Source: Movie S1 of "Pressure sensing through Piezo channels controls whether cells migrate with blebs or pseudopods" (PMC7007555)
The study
The authors film Dictyostelium amoebae moving under a thin agarose overlay on glass, use a "cell squasher" to press on them with defined uniaxial loads, and test how mechanical load affects the way the cells move.

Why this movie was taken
It appears to be the reference condition, a cell under a soft 0.5% agarose overlay (Young's modulus 6.6 kPa) with no added load. The file carries no caption, so this is taken from the file number and the place where the text cites Movie S1. The cells are aggregation-competent Ax2 (parental strain) chemotaxing toward cyclic AMP in KK2MC buffer. Green should be ABD120-GFP, a reporter for F-actin. Single panel, one cell; the direction of the cyclic AMP source is not marked. The printed clock, read as h:min:s, runs from 00:00:00 to 00:03:18 over 99 frames, about 2 s apart. Scale bar 15 µm.

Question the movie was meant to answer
What kinds of projections (pseudopods, blebs or both) does the cell make as it moves, and where is F-actin during this?

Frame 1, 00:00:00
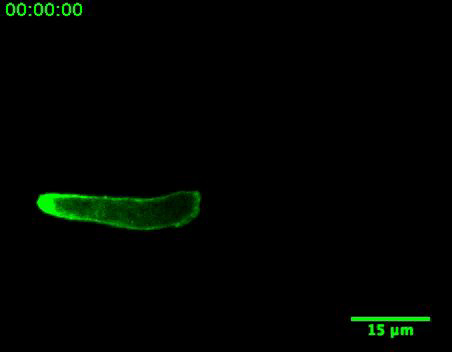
This is a single aggregation-competent Dictyostelium amoeba, squeezed between glass and soft agarose and chemotaxing toward cyclic AMP. Beneath its plasma membrane lies a cortex of actin filaments, which myosin II can contract, reported here by ABD120-GFP binding to F-actin. This probe is the actin-binding domain of filamin (ABP-120). In other chemotaxing Dictyostelium it favours the side and rear cortex and can be scarce in a leading protrusion that phalloidin shows to be rich in F-actin (PMC2275727), so a dim front need not lack filaments. From other work, such a cell can advance in two ways. In a pseudopod, new actin polymerises against the membrane and pushes it steadily outward, so the projection is filled with F-actin. In a bleb, cytoplasmic pressure tears the membrane off the cortex and drives it out within about a second; the bleb starts without a cortex, rebuilds one, and leaves the old one behind as a fading arc. The paper asks how load shifts this balance, and this cell is probably the unloaded reference.

The cell is already strongly polarised, about 32 µm long and 4–7 µm wide. The reporter is concentrated in one narrow, tapered end, a thin cortex runs along both flanks, and the cell interior is dim. The bright cap is probably the contractile rear, and the broader opposite end, with its thin, slightly uneven cortex, the front. A dense actin-filled pseudopod at the tapered end would be the alternative, and only movement can decide. No bleb with a detached cortical arc is clear yet.

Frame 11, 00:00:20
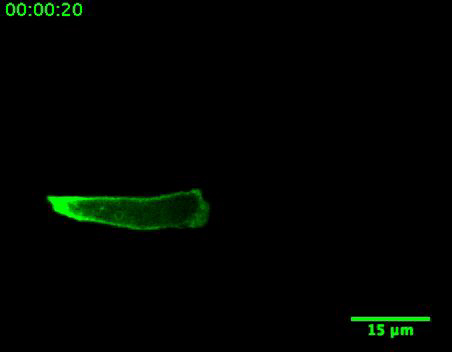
The cell's movement settles its polarity: the dense F-actin cap is the rear and the broad end is the front. The rear has been drawn forward by about 2 µm and the front has advanced about 1.5 µm in 20 s, so the body translocates at almost constant length.

The front is extending a pseudopod. F-actin thickens first at one side of the leading edge, then fills a blunt lobe that bulges forward gradually. Actin polymerising against the membrane would produce this slow, actin-filled growth. No actin-poor bulge with a detached cortical arc appears, although a very small bleb healing within the 2 s sampling could be missed.

The rear cap narrows from rounded to obliquely pointed, with one corner trailing, probably because myosin II contracts this cortex while that corner detaches late. A faint actin-lined ring of 1–2 µm travels with the cell body, possibly an endocytic vesicle.

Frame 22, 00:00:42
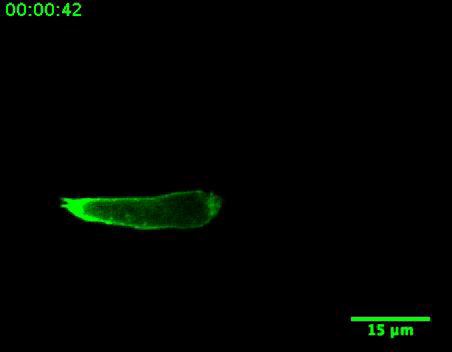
The cell keeps advancing by actin-driven pseudopod growth matched by rear retraction: both ends move about 2.5 µm in 22 s (roughly 7 µm/min), so its length holds. Polymerisation at the front is shifting sideways. The F-actin-filled lobe, first biased to one side of the leading edge, becomes narrower and more central while its former base rounds off behind a thin cortex. The opposite front corner hardly advances and loses F-actin, becoming a shoulder of the flank. Local actin turnover probably redirects growth this way. The tip advances gradually and stays filled with patchy F-actin, with no clear detached arc, so there is still no evidence for a bleb.

At the rear, the dense cap splits into two short prongs late in the interval. These are probably membrane tethers or retraction fibres, left where adhesions release last as the contracting cortex pulls in between. The small actin-lined ring travels forward with the body, then becomes indistinct; it may have shed its actin or left the focal plane.

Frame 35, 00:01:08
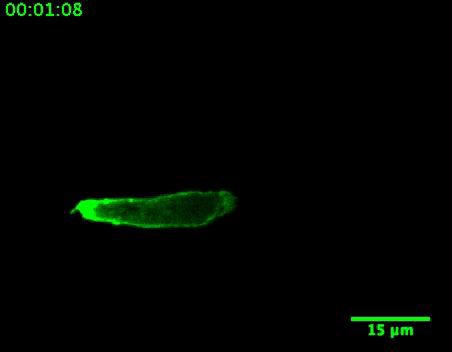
The cell is still crawling by pseudopod extension, now from one corner of the front, and at the very end a bleb begins to open beside that pseudopod. F-actin gathers into a band at the corner and the front grows past it in ruffled lobes, gaining about 2.7 µm in 26 s with a short pause midway. The lobe stays filled with diffuse F-actin and its tip advances gradually, so it is still a pseudopod, even though it is dimmer than the band behind it. The other corner smooths into an oblique flank with a thin cortex, which leaves a concave notch where lobe and flank meet.

From 00:01:06 a small pocket, no brighter than the cell interior, appears in this notch outside the flank cortex, which keeps its place behind it; by 00:01:08 a faint new edge bounds the pocket. An F-actin-poor space in front of an intact cortex is the start of a bleb. Its site fits other work in which Dictyostelium blebs form preferentially on the concave flanks of pseudopods, where membrane tension pulls outward on the membrane (PMC5532237).

At the rear, the two prongs give way to one bent tail as the cap becomes blunter, probably through continued myosin II contraction. The tail tip is dragged forward too, so it is not firmly anchored. A small F-actin-rich bump on the flank stays nearly fixed as the cell passes, possibly an adhesion.

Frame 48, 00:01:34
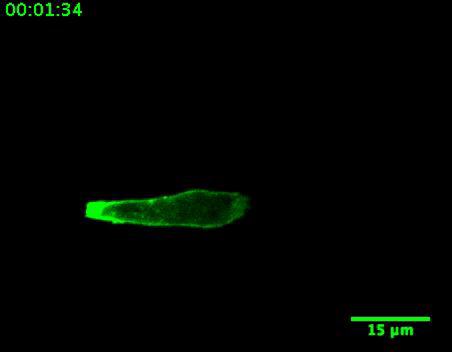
The bleb beside the pseudopod now opens fully. Between 00:01:08 and 00:01:10 its membrane jumps outward by about 0.8 µm along the oblique flank, from the notch toward the front corner. The former cortex stays behind as a thin, straight F-actin scar, with 1–1.5 µm of cytoplasm no brighter than the cell interior in front of it. An asterisk, probably the authors' bleb mark, appears beside it at 00:01:10–00:01:12. F-actin lines the new edge by 00:01:12, while the scar fades from about 00:01:18 and is lost by about 00:01:22, consistent with a new cortex assembling as the old one disassembles. Cytoplasmic pressure, probably raised by myosin II contraction, would explain the abrupt start.

The pseudopod then seems to use the new space. By 00:01:24 the part of the former bleb next to it holds clearly more F-actin than the old cortex did, and this falls again by 00:01:34, probably because polymerisation spread there for a while. The tip meanwhile advances gradually, about 2.5 µm in 26 s, filled with diffuse F-actin. The cell thus uses both modes side by side.

At the rear, the bent tail shortens and is absorbed, leaving a blunt cap. A shoulder and the small flank bump remain nearly fixed as the cell passes, probably held by contact with the substrate or agarose.

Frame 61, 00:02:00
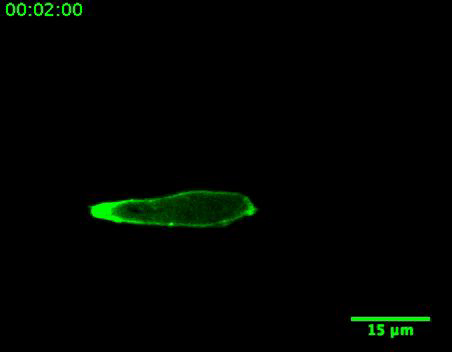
The cell nearly stalls: its body advances only about 1 µm in 26 s, against about 2.7 µm in the previous interval, with the front gaining about 1.5 µm and the rear tip less than 1 µm. Its leading pseudopod is reorganising. The broad lobe filled with diffuse F-actin condenses by 00:01:48 into a narrow, dense patch at the tip, which then creeps forward as a small knob while the rest of the front keeps a thin cortex. Polymerisation has probably become confined to this spot, though a slight focus change could also sharpen the patch.

A second, much smaller bleb probably opens at 00:01:58, on the same front flank as the first. F-actin brightens in the cortex there from 00:01:54; then the edge steps out by about 0.6 µm within 2 s over a stretch of roughly 3 µm. The bright cortex stays in place and the space outside it is dim at first, as in the earlier bleb. No asterisk marks it, and at this size the reading is less certain.

At the rear, the F-actin cap changes from square to tapered, probably as myosin II gathers cortex there; the pressure this raises could have helped the bleb, but the movie does not report it. An F-actin spot on one flank fades by about 00:01:48, while another appears near 00:01:52 on the opposite flank and stays put, possibly a transient adhesion or endocytic patch.

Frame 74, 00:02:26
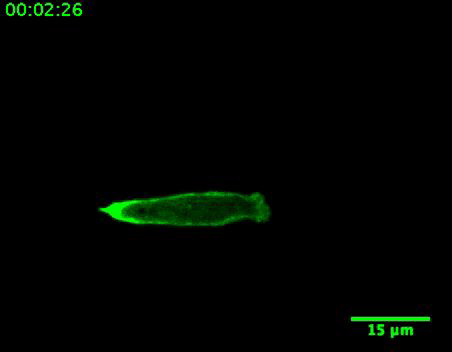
The cell regains speed because the small actin knob becomes a new pseudopod. Its tip gains about 2.5 µm in 26 s (roughly 6 µm/min) in steady small steps, while the knob widens from about 1.5 µm to a fan some 5 µm across. F-actin fills this lobe from the start and grows patchier as it spreads, as expected if polymerisation sites multiply along its edge. The knob was thus the seed of the next pseudopod. The old front remains behind as sloping shoulders and a narrower neck.

The probable small bleb on the front flank heals. F-actin rises along its outer edge from about 00:02:02, while the inner, older cortex dims without moving and is gone by about 00:02:12, leaving a single cortex at the new position. This sequence supports the bleb reading. The pseudopod itself shows no sudden actin-poor bulge or detached arc.

The rear tip barely moves for the first few seconds and gains about 1.9 µm in all, while the cell body just ahead of it gains about 2.5 µm. Its cap narrows to a crescent trailing a short spike, probably because myosin II draws the cortex inward while the tip still drags. The flank F-actin spot stays put and disappears by about 00:02:14, so it was transient.

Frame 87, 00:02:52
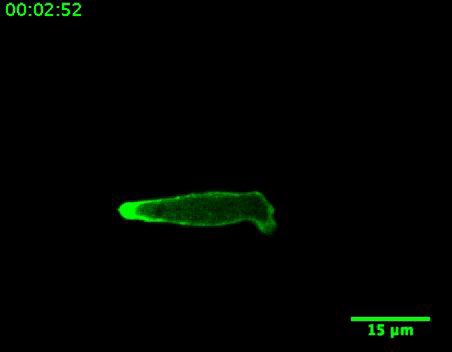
The pseudopod splits, and one half takes over: the cell is steering. The fan's two corners become separate F-actin-rich points around a concave edge. One stops advancing and loses its F-actin by 00:02:48, rounding into a shoulder, while the other grows obliquely by about 2 µm as a lobe filled with diffuse F-actin. Polymerisation has probably been retained at one site and lost at the other. Growth is gradual, without a detached arc, so there is no sign of a bleb here.

The rear tip moves about 3.5 µm forward against roughly 1.2 µm at the front, and the cell shortens by about 2.3 µm. Most of this is the loss of the trailing spike, which bends and is absorbed into a rounded, compact cap: the tip jumps about 2.3 µm between 00:02:32 and 00:02:38. The cell body in front of it moves only about 2.7 µm over the whole interval, much as before, so a lagging tail tip is catching up rather than the whole rear surging. Release of a last attachment under myosin II tension would explain the jump. Cytoplasm pushed forward may help fill the former neck on the shoulder side.

A flank F-actin spot stays fixed while the rear approaches, then disappears, like the earlier transient one.

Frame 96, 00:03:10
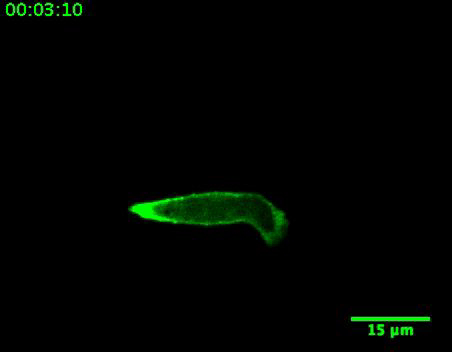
The cell completes its turn: the winning lobe becomes the new front, and the body begins to follow it round a bend. The lobe grows steadily, about 2 µm along the cell axis and 2 µm sideways in 18 s, while the notch left by the split fills in and the losing corner smooths into a thin-cortex shoulder. F-actin spreads from a small patch into a broad band along the leading edge. Dim cytoplasm flows into the widening neck behind it, probably aided by contraction from the rear.

By the end, a brighter F-actin line separates this cytoplasm from the dimmer outer part of the band. It resembles a bleb scar, but the outer part contains F-actin throughout its gradual growth, so a pseudopod with denser actin at its base is more likely.

The rear follows by about 2.3 µm, so cell length holds again. Its compact cap draws out into a longer, pointed cone, probably because myosin II keeps gathering cortex while the tip drags slightly.

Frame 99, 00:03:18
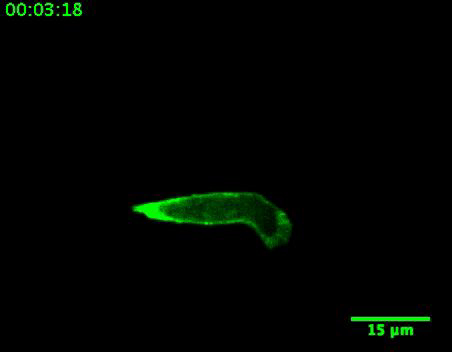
The cell continues round its bend with a pseudopod. Leading edge and rear tip gain about 0.8 and 0.5 µm in 8 s (front roughly 6 µm/min), so length holds. The F-actin band's inner boundary advances with the edge by about 1 µm along the lobe, while its brighter line becomes patchy and the outer part stays filled. A bleb scar would stay put as it faded, so this supports the pseudopod reading: actin probably assembles at the edge and disassembles at the base, where dim cytoplasm follows.

The rear cap tapers to a thinner spike, with a step on one side where the cortex draws in faster than the tip. A dark, reporter-free spot just ahead of the cap, which has travelled with the rear since about 00:01:40, finally disappears. It had been shrinking since about 00:02:40, so it is probably a vacuole, possibly the contractile vacuole, slowly emptying or leaving focus rather than discharging at once.

Across the movie, pseudopods drive nearly all the advance. One bleb is clear and a second, much smaller one is probable, both on the same front flank beside the pseudopod. The reporter is brightest in the rear cap, diffuse in pseudopods and thin along the flanks.

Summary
A chemotaxing Dictyostelium amoeba advances by coupling actin-driven protrusion at the front to cortical contraction at the rear. This cell kept its polarity throughout: a bright ABD120-GFP cap marked the rear, and front and rear each moved about 17–18 µm in 198 s (roughly 5 µm/min), with length staying between about 31 and 33 µm.

Until about 00:01:08, pseudopods filled with patchy F-actin shifted from one part of the leading edge to another. One clear bleb started at 00:01:06 in the concave notch between the leading lobe and the flank, spread along the flank by 00:01:10, and its old cortex was lost by about 00:01:22. The cell then nearly stalled, while frontal F-actin condensed into a small knob (00:01:48–00:02:00) that seeded a fan-shaped pseudopod by 00:02:26. A second, much smaller bleb probably opened on the same front flank at 00:01:58 and healed by about 00:02:12. The fan split, one half lost its F-actin by 00:02:48, and the winner carried the cell round a bend until 00:03:18. The cell body followed fairly evenly apart from the stall, while the tail tip lagged and jumped, most strongly at 00:02:32–00:02:38. Myosin II contraction probably drives retraction, but it was not labelled.

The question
The movie answers this partly: clearly for this cell, but it is only one cell. Movement is mostly by pseudopods, which grow gradually and contain F-actin throughout (00:00:42, 00:02:00–00:02:26, 00:02:52–00:03:18). Blebs are few and small: one clear (00:01:06–00:01:22) and one probable (00:01:58–00:02:12, about 0.6 µm deep and not marked by the authors). They are recognised by a sudden outward step, a space no brighter than the cytoplasm, and a stationary, fading old cortex. Still smaller blebs could heal within the 2 s sampling.

The reporter is brightest in the rear cap, thin along the flanks, and diffuse or patchy in pseudopods; it is initially sparse in the bleb, then lines its new edge. This is not a map of total F-actin. The probe is filamin's actin-binding domain, which in other chemotaxing Dictyostelium gathers at the rear and can be scarce in front protrusions that phalloidin shows to be rich in F-actin (PMC2275727). The front-to-rear contrast here is therefore probably exaggerated. Whether load changes the balance needs the loaded movies.

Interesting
First, both blebs opened on the flank beside the pseudopod rather than at its tip, and the clear one began in a concave notch. Other work predicts this, because membrane tension pulls outward where the surface is concave (PMC5532237). F-actin then built up in the part of the clear bleb next to the pseudopod, so the bleb may have cleared space for it; two events are too few to be sure. Comparing edge curvature with bleb sites in many cells, with a membrane marker and faster imaging, would test it.

Second, the tail tip moves in fits although the body does not. The tip barely moved between 00:01:46 and 00:02:04, when the whole cell was slow, then trailed as a spike that jumped about 2.3 µm in 6 s (00:02:32–00:02:38), while the body ahead of it kept nearly constant speed. This suggests late release of an attachment at the tail; I am moderately sure. Traction imaging with myosin II labelled would test it.

Third, the cell turns by splitting a pseudopod and keeping one half. The split and loss are clear, but the cause is not: the cyclic AMP gradient, internal competition for actin regulators, or local resistance from agarose could choose the winner. In other Dictyostelium cells with several pseudopods, the one kept points closer to the cyclic AMP source than the one retracted (PMC2729408), but the source is not marked here. A Ras or PIP3 reporter in a known gradient, compared with uniform cyclic AMP, would separate these.

F-actin spots on both flanks also stay fixed while the cell passes, then vanish after about 20–30 s (for example, the spot at 00:02:00, gone by about 00:02:14). They may be adhesions or endocytic patches; co-imaging paxillin and clathrin near the glass would distinguish them.

